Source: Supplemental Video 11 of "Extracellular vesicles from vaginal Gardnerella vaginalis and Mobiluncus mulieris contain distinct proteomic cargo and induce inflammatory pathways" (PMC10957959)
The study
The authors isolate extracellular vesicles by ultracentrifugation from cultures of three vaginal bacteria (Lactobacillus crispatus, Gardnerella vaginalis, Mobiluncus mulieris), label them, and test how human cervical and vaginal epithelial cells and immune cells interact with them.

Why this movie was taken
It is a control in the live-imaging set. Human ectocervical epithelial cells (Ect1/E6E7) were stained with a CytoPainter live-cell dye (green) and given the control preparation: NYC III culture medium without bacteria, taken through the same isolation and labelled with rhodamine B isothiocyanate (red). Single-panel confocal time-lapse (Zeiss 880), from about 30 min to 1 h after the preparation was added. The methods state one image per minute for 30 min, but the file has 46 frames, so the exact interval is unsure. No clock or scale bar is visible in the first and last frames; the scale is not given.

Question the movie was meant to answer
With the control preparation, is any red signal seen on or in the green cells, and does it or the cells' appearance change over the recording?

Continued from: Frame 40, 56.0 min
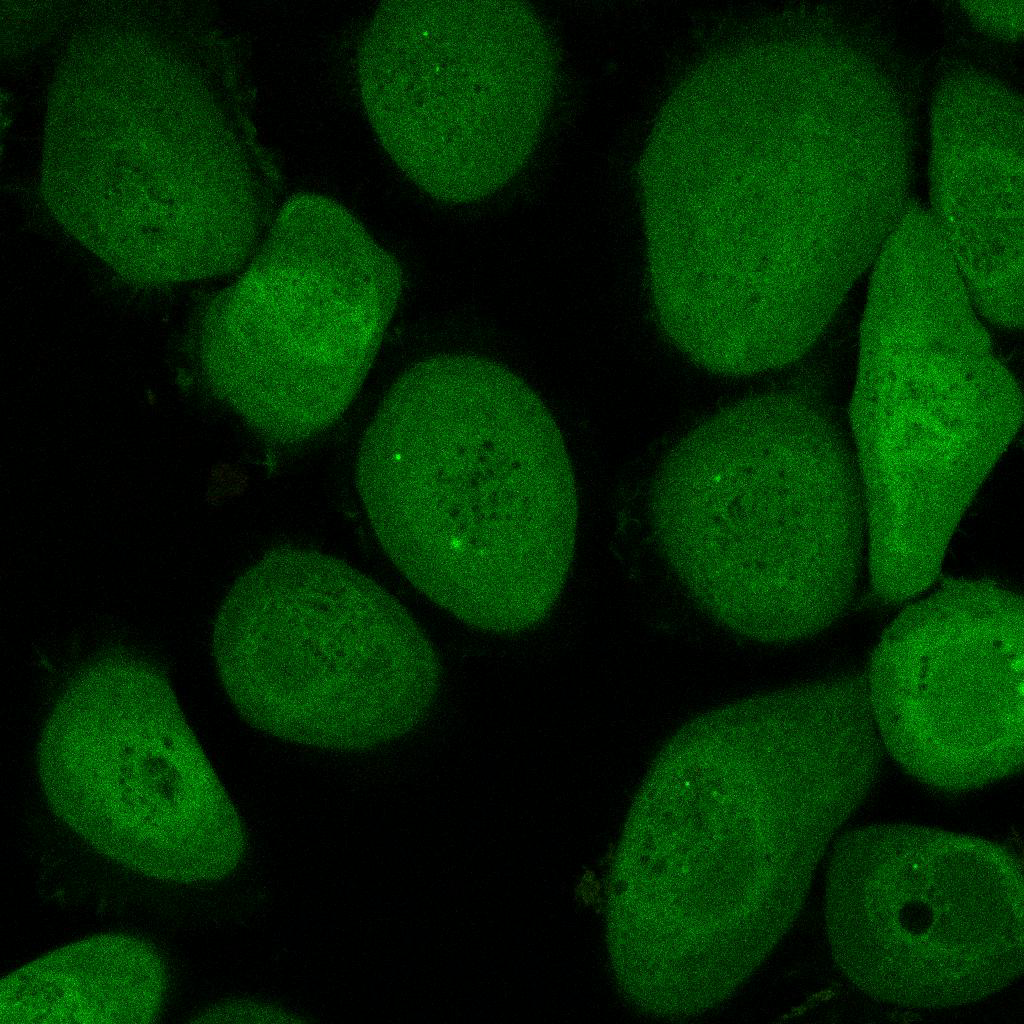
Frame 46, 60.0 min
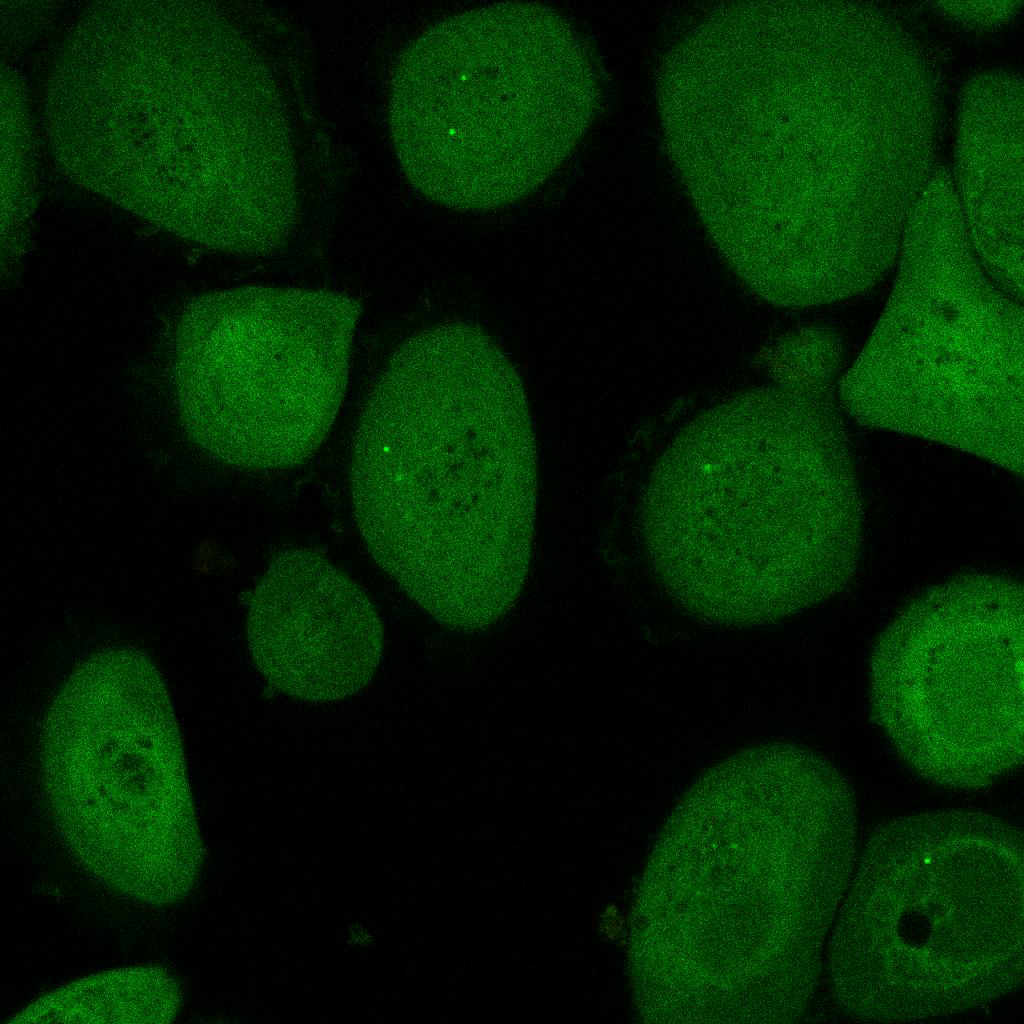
The cells release several anchors in quick succession. The bright cell's foot lets go of the cell below between 56.7 and 57.3 min; its long end snaps back, leaving a broad wedge still anchored beside the large cell. The speed fits elastic and actomyosin recoil after adhesion failure. The rounded cell then pushes a frilled lobe into the gap beneath the large cell from about 58 min, probably an actin-driven protrusion. From about 59 min this lobe carries a new weak rhodamine streak, perhaps debris picked up on its surface or entering focus.

The lower cell withdraws its long extension mainly between 58 and 58.7 min and becomes oval. The oval cell, now polygonal, separates from the far-edge cell. The former teardrop cell's cross-section halves between 56.7 and 60 min, ending as a small disc with marginal knobs. Its CytoPainter dims slightly rather than concentrating, so leaving the focal plane probably contributes as well as rounding; death cannot be judged.

The patch stays outside and the lower cell's clump stays on its edge, while the tiny spot inside that cell is still detectable. This control therefore ends with sparse extracellular and surface signal, a trace inside at most, and no visible accumulation.

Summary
Ectocervical epithelial cells in sparse culture stay motile by making and breaking adhesions. Actin-driven spreading probably advances some edges while actomyosin contraction pulls in others. CytoPainter fills the cell bodies throughout, dimming by about a fifth, so most membranes probably stay intact.

The small tapered cell lost its corner contact by 32 min and rounded up. The elongated cell met the triangular cell by about 40.7 min, separated by about 49 min, and later rounded. The triangular cell collapsed its corners by 44 min and became oval. The bright cell narrowed into a strap by 44.7 min, widened again, then released its foot at 56.7–57.3 min. That fast retraction suggests stored tension. The rounded cell pushed out a lobe from about 58 min, and the lower cell withdrew its extension by 58.7 min.

Dye-excluding compartments and CytoPainter puncta persisted while changing position or focus. Weak rhodamine signal lay mostly in sparse clumps outside cells or at their edges, with tiny spots inside two cells.

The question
Yes, but very little is seen, and it does not accumulate inside cells. Outside, a rhodamine-bearing patch persists from 30 to 60 min, apart from one focal dip at 48 min, and a debris strip carries a trace from 30.7 min. On cells, a clump stays attached to the lower cell's edge for the whole recording and becomes two to three times stronger, and the rounded cell's lobe carries a streak from about 59 min. Inside, the lower cell holds one tiny spot from 30 to 60 min, with gaps, and the elongated cell a fainter one from 34.7 to 52 min. These spots sit where CytoPainter is dim and travel with the cells. They may be endocytosed label or autofluorescent lysosomes. The lower cell's spot was present at the start and did not brighten.

In the L. crispatus vesicle movie of the same cell type, the strongest rhodamine signals are roughly ten times brighter, but CytoPainter is brighter there too, so settings may differ. The endocervical control shows several intracellular spots, so the bacteria-free preparation can have signal inside cells. The cells change shape, position and contacts markedly without any visible link to rhodamine. Material outside the optical section, the first 30 min and unlabelled cells remain untested.

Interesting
First, the lower cell's internal spot behaves like a loaded organelle in a control without bacteria. Labelled proteins and lipoproteins can pass dye to cells without vesicles (PMC5699187, with lipophilic dyes). I am confident that the spot is real and moves with the cell, but not that it is rhodamine. Unstained cells, z-stacks and LAMP1 would separate uptake from autofluorescence.

Second, a clump travels with the lower cell's trailing edge from 30 to 60 min while its rhodamine signal rises, suggesting that motile cells gather debris on retraction fibres or surface matrix. Attachment is clear; whether the rise is gathering or focus is not. Such material could be mistaken for vesicle binding. Z-stacks, a membrane dye and washing would test this.

Third, one right-hand cell keeps a large dye-excluding compartment beside a perinuclear dye-rich network throughout. It could be a swollen endosome, macropinosome or lipid droplet; fluid-phase dextran, LAMP1 and a neutral-lipid stain would tell. The former teardrop cell becomes a small disc with marginal knobs by 60 min. This could be rounding with blebbing, early death, mitotic rounding or focal change, and would need longer z-stack imaging with DNA and annexin V.

